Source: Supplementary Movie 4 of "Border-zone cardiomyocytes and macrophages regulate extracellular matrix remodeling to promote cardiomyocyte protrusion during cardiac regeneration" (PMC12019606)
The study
The authors injure the ventricle of adult zebrafish by touching it with a liquid nitrogen-cooled probe (cryoinjury), then study how heart muscle cells (cardiomyocytes) at the wound border behave during regeneration. They culture living 100 µm vibratome slices of injured ventricles and film them by confocal microscopy.

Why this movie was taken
It shows trabecular cardiomyocytes at the wound border at an early stage, 3 days after cryoinjury; other movies in the set were taken at 10 days. The slice is from Tg(myl7:actn3b-EGFP) fish, in which cardiomyocytes carry EGFP-tagged Actn3b, a marker of the sarcomere. Single panel, shown in greyscale; bright is EGFP signal. No drug or mutation is mentioned. A 20× objective and 1.5 µm z-steps were used, one time point every 15 min for 12 h; the clock is printed in hours. Time-lapses were corrected for drift. There is no scale bar, and the injured area is not labelled in the frames.

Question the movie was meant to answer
What, if anything, do the ends of trabecular cardiomyocytes at the wound border do over 12 h at this stage, and if they move, how far and in which direction?

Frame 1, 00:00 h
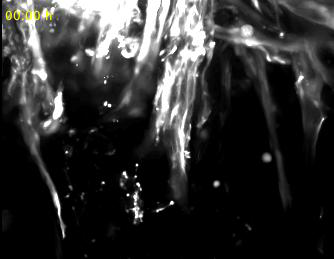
Trabecular cardiomyocytes line the ventricle's lumen as branching muscle bundles, joined end to end so that each contraction passes along the bundle. Actn3b sits at the Z-discs, where it cross-links the actin filaments of neighbouring sarcomeres, so Actn3b-EGFP reports where cardiomyocytes hold contractile material. Other cells are invisible here, including the macrophages, fibroblasts and endothelium that normally populate a cryoinjury, so a dark area is not necessarily empty.

Three days after freezing, the surviving muscle has lost its partners on the wound side. Dense, strongly labelled bundles give way to ends that point into a largely unlabelled region, probably the injured area, though it is not marked. These ends differ: the central trabecula is a thick bundle of parallel strands with a ragged margin and a fainter tip, while others are long, thin and tapered. Some may not truly be free, because faint label lies beyond the left tapered tip and in line with the slender strand beside the central trabecula. The scattered specks and beaded clump are probably remnants of dead cardiomyocytes, or EGFP-containing debris taken up by phagocytes.

A slender end could be a protrusion already reaching into the wound, or simply what the injury left of a trabecula; one frame cannot decide. The next 12 h test whether these ends advance, retract or stay put, which bears on how muscle begins to re-enter damaged tissue.

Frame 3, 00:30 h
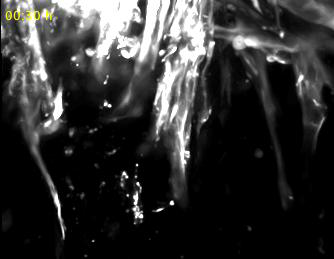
Over the first half hour the muscle ends mostly hold their ground. The tapered end nearest the left edge of the muscle, the faint tip of the central trabecula and the long thin end to its right all stop where they did before, so none is advancing or retracting fast enough to see yet. The one candidate is a slender strand beside the central trabecula: a faint taper below its swollen end comes into view by 00:15 and is still there now. It could be an early protrusion, but a faint segment farther out along the same line was already present at 00:00. A thin continuation that was there all along, partly out of focus, is therefore likelier.

The fastest movers are round, EGFP-positive bodies. One, with a darker centre, crosses from the far side of the cross-running trabecula to its wound-facing side by 00:15 while the muscle around it stays put, and those in the dark region move, fade or disappear. They are probably phagocytes carrying cardiomyocyte debris, though loose, rounded dead cells drifting in the slice would look similar. Meanwhile the beaded clump barely moves, suggesting that those remnants are held in the tissue.

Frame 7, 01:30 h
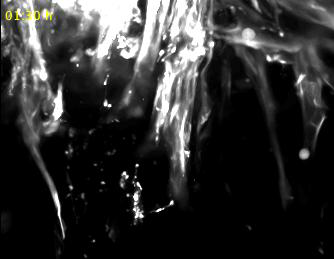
The trabecular cardiomyocytes keep their ends in place for another hour. The left tapered end, the central tip and the long thin end stop where they did before, so any advance is slow compared with this interval. The slender tail beside the central trabecula persists but gains no clear length, and a faint segment farther out along its line is seen again at several time points, which weakens the case for active protrusion. The faint, broad muscle foot left of the central trabecula varies in brightness, but its outer edge stays put. The muscle there is neither retracting nor spreading, and its flicker fits small changes in focal depth.

The round EGFP-positive bodies remain the fast component. One shifts from the wound-facing side of the cross-running trabecula at 01:00 to its far side by 01:30, while those in the dark region turn up many diameters apart at successive times, too far to match individually. Their smooth outlines and large jumps now favour loose, rounded cells carried by fluid over my earlier suggestion of crawling phagocytes, though neither is excluded. The beaded remnants stay anchored.

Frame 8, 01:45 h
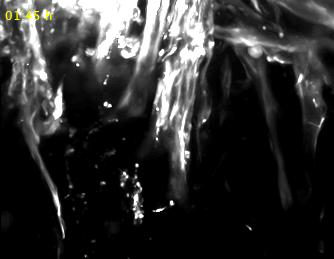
The trabecular cardiomyocytes still show no net advance into the wound. The left tapered end and the long thin end stop where they did 15 min ago, and the central trabecula's faint tip, if anything, reads slightly shorter, within the uncertainty of its blurred edge. The slender strand's tail is now a clearer, more continuous line, joining the swelling to the faint segment already seen farther out, so a thin existing strand has come into view rather than grown. The swelling above it, a faint spindle nearby and a fine cross-strand in the rightmost trabecula change appearance at the same time, and the cross-strand was itself visible within the first half hour. Several structures altering together points to a small shift in focal depth rather than local growth.

The round EGFP-positive bodies again move most: one now sits on the wound-facing side of the cross-running trabecula, and another beside the rightmost trabecula has gone. The muscle they pass does not deform, consistent with loosely held cells, while the beaded remnants remain anchored.

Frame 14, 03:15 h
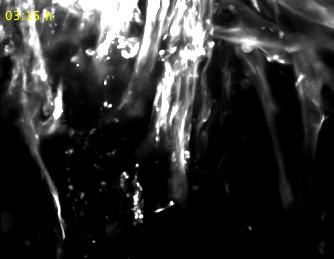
The trabecular cardiomyocytes still hold their ends: after another 90 min the left tapered end, the long thin end and the central trabecula's faint tip all lie where they were. The slender strand's tail, my earlier candidate for a protrusion, is now faint again, and the fine cross-strand in the rightmost trabecula fades, returns at 02:45 and fades again. Such reversals fit shifts in focus better than growth and withdrawal.

The round EGFP-positive body on the cross-running trabecula switches sides repeatedly, yet stays within a few diameters of the same bright patch. If it is one cell, it is confined or adherent there, so my fluid-drift explanation fits it poorly; a phagocyte moving over the muscle is again plausible. The round bodies in the dark region still appear for single time points, as drifting cells would.

The beaded remnants stay anchored, but their individual beads rearrange slightly, perhaps because unlabelled phagocytes are handling them.

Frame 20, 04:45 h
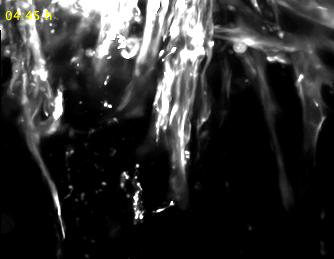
Nearly five hours in, the trabecular cardiomyocytes are still not extending into the wound. The left tapered end and the long thin end have not moved, and the central trabecula's blurred tip only fluctuates within its own soft edge. At 03:45 the slender strand's taper and the fine cross-strand in the rightmost trabecula sharpen together, then fade, so a shared focal shift explains these changes better than separate protrusions. A fine protrusion with little Actn3b could still go undetected, because the reporter mainly shows contractile material.

The loose round EGFP-positive bodies have nearly gone from the dark region. After turning up at most time points until 03:00, they are represented in this interval by a single one at 04:15, far from the muscle. Loose cells settling or washing out would explain this, whereas recruited phagocytes would be expected to accumulate. The body on the cross-running trabecula stays behind, hopping about one diameter back and forth and ending on the wound-facing side. It keeps its size and a smooth outline with brighter spots inside. This could be a phagocyte holding ingested EGFP, but it never visibly elongates as a crawling cell usually would, so a rounded cell loosely tethered to the muscle seems at least as likely. The beaded remnants stay anchored, with no sign of net clearance.

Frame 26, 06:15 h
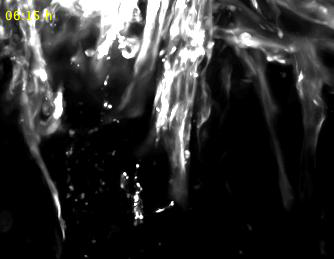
The trabecular cardiomyocytes remain static at their ends past the halfway point: the left tapered end, the long thin end and the central trabecula's blurred tip show no net advance or retreat. A small bulge again shows along the side of the left tip, as it did at 00:00 and at several later time points, without the end gaining length. Because the bulge comes and goes at one position, slight tilting in depth that reveals another part of the terminal cardiomyocyte explains it better than remodelling. Faint threads beyond the rightmost trabecula must persist before they count as protrusions.

The swelling on the slender strand alternates between speckled and smooth while its outline stays in place, so its changes still look reversible.

The round EGFP-positive body spends 05:00 to 05:45 on or beyond the cross-running trabecula, dips to the wound-facing edge at 06:00 and is back over the muscle now, still beside the same bright patch. This continued confinement supports adhesion or tethering, without identifying the cell. Bright granules on the central trabecula and the beaded remnants also stay put, showing little net clearance.

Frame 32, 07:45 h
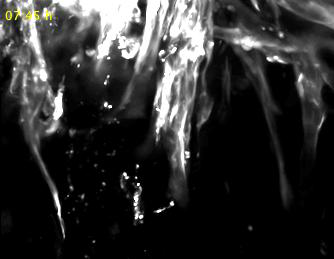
The trabecular cardiomyocytes go another 90 min without extending into or withdrawing from the wound: the left tapered end, the long thin end and the central trabecula's blurred tip all stop where they did. The side bulge on the left tip, pointed at 07:00, has gone again and the end is a single fine taper, while the faint threads beyond the rightmost trabecula come and go without a lasting outline. The parallel strands of the central trabecula also keep their arrangement, suggesting that its contractile scaffold is stable, although Actn3b-EGFP could miss thin protrusions lacking sarcomeres.

A small EGFP-positive granule on the slender strand brightens at 06:45 and 07:00 and dims by 07:15. A granule has appeared at this same position on and off since 00:00, so it is probably resident in or on the strand and passing through focus, not debris that has just landed. The round body drops to the wound-facing side at 07:00, returns by 07:15 and is lower again now, still confined. The beaded remnants remain anchored.

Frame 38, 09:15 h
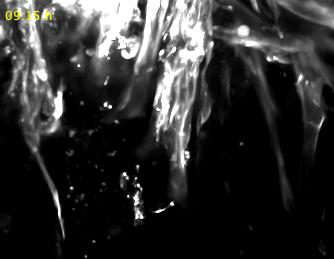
The trabecular cardiomyocytes remain anchored at their wound-side ends after more than nine hours. The left tapered end stops in the same place, and the central trabecula's faint tip and the long thin end differ by no more than their blurred edges vary between time points. In other zebrafish work, 3 days after cryoinjury is still an inflammatory phase, with leukocytes through the myocardium and collagen already laid down near the wound (PMC7243279), so the border muscle may not yet be ready to invade. Poor slice health could also keep the ends still. Cultured zebrafish heart slices elsewhere showed no significant loss of cardiomyocytes (PMC8489017), but nothing here tests viability directly.

The slender strand's swelling brightens at its lower edge from 08:15, then dims again by 09:15 within the same outline, so sarcomere assembly there is not supported. In the trabecula left of the central one, the strong signal ends in a rounded margin at 09:00 and again now.

The round EGFP-positive body lies on the wound-facing side of the cross-running trabecula at 08:00 and 08:30 and on its far side at 08:15, 08:45 and now. Repeated returns again favour a tethered or adherent cell over free drift. The beaded remnants persist, and the short rod beside the central tip bends slightly without detaching.

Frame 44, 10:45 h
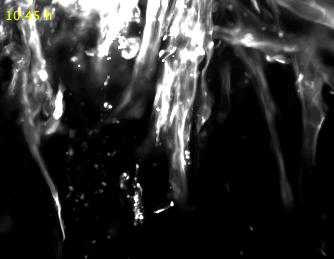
The trabecular cardiomyocytes at the wound border keep their ends in place for another 90 min: the left tapered end, the central trabecula's faint tip and the long thin end all stop where they did. With just over an hour left, the absence of net extension looks like a stable state rather than a slow start, at least for structures containing Actn3b.

The one small change that lasts is in the slender strand, whose lower edge is about a third brighter from 10:15 to 10:45 than its average over the earlier hours, without lengthening. Added sarcomere material could do this, but muscle on this side of the slice brightens slightly while the left tapered end dims, so a slow tilt of the slice through the focal plane is likelier. A bright granule on the far-right strand of the central trabecula is clear from 10:15, but it has been seen at that spot since 00:00, and the strand beneath it keeps its shape. It is probably an aggregate or debris that stays in place.

The round EGFP-positive body is on the wound-facing side at 09:30 and 09:45, returns to the far side by 10:15, and ends back over the bright patch, still confined. The beaded remnants are not cleared.

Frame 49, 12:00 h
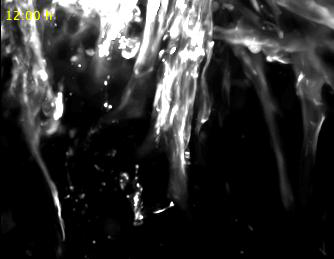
The trabecular cardiomyocytes finish the 12 h with their wound-side ends where they began: the left tapered end, the central trabecula's faint tip and the long thin end show no net extension or retraction beyond the blur of their edges. Drift correction could hide movement of the whole slice, but not one end lengthening relative to its neighbours. At this stage, then, border muscle visibly holds its position. It may still lack the cues or cell state needed to invade, though poor slice health or protrusions lacking Actn3b remain possible.

In the trabecula left of the centre, the rounded margin where the strong signal gives way to the faint foot is at its sharpest at 12:00. It has appeared in the same place before, including around 09:15, so this is probably a standing boundary passing in and out of focus rather than new remodelling.

The round EGFP-positive body crosses back and forth, ending on the wound-facing side, still confined. The beaded remnants and short rod flex but stay anchored, so debris clearance remains incomplete.

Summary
Trabecular cardiomyocytes are joined end to end into contractile bundles, and cryoinjury leaves those at the border without partners on the wound side. Actn3b-EGFP reports their Z-disc material, so other cells and protrusions lacking sarcomeres may go unseen. At 00:00 several muscle ends, some thick and ragged and others slender, point into a largely unlabelled, presumably injured region. They stay in place through 12:00, and the parallel strands of the central trabecula keep their arrangement. Apparent changes recurred at fixed places, as focal shifts would produce: the slender strand's tail, partly visible from 00:00, came and went, and so did the left tip's side bulge. The slender strand brightened late without lengthening, while muscle on that side brightened and the left side dimmed, which fits a slow tilt. Loose round EGFP-positive bodies were common in the dark region until 03:00 and almost absent after 04:15, while one stayed and repeatedly crossed the same cross-running trabecula. Beaded remnants flexed but remained. The system therefore shows static border muscle beside mobile bodies and incompletely cleared debris.

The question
Over 12 h at 3 days after injury, the trabecular cardiomyocyte ends neither advance into the wound nor retract measurably. Comparing the first and last 2 h, the left tapered end, the central trabecula's faint tip and the long thin end shift by less than one width of the fine left tip, with no consistent direction. No distance in micrometres can be given without a scale bar. In the paper's 10-day movie of the same reporter, the end marked by the authors reaches farther by roughly one width of its own tip, though much of that gain comes in the first 45 min, so the contrast is modest. The movie answers clearly for these labelled ends in this slice, but only partly for the biology. Protrusions lacking Actn3b could be missed, slice viability is untested, and one slice per stage cannot show that the stillness is stage-specific.

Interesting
First, one round EGFP-positive body seems to stay beside the same patch of muscle. It hops about one diameter between time points, yet is no farther away after hours than after 15 min. It could be a tethered, rounded dead cardiomyocyte swaying in the slice, or a phagocyte carrying debris. In the paper's 10-day movie with separate cardiomyocyte and macrophage reporters, smooth round bodies carrying the cardiomyocyte label lacked the macrophage label, while cells carrying the macrophage label were mostly irregular and branched. That favours a cardiomyocyte origin, but the stage and reporter differ. Confinement is fairly sure, identity is not. A macrophage reporter, a death dye and faster imaging would separate these.

Second, the beaded remnants keep their elongated, roughly trabecula-parallel arrangement throughout. They, the short rod and the central tip creep wound-ward together by well under one width of the fine left tip, as if held in one slowly deforming tissue. They may be residue of a dead trabecula held in matrix, which might later guide muscle. Persistence is sure, the rest is a guess. Matrix and macrophage labelling, followed to later stages, would test it.

Third, the trabecula left of the central one ends its strong signal in a rounded margin above a faint foot. This margin recurs at several time points and is sharpest at 12:00, while the foot's outer edge never moves. It could mark a boundary with a cardiomyocyte disassembling its sarcomeres, or just depth. In other zebrafish heart slices, cardiomyocytes next to the injury show diffuse Actn3b-EGFP near the membrane (PMC8489017), which makes the first reading plausible at low confidence. A membrane reporter and full z-stacks would decide.

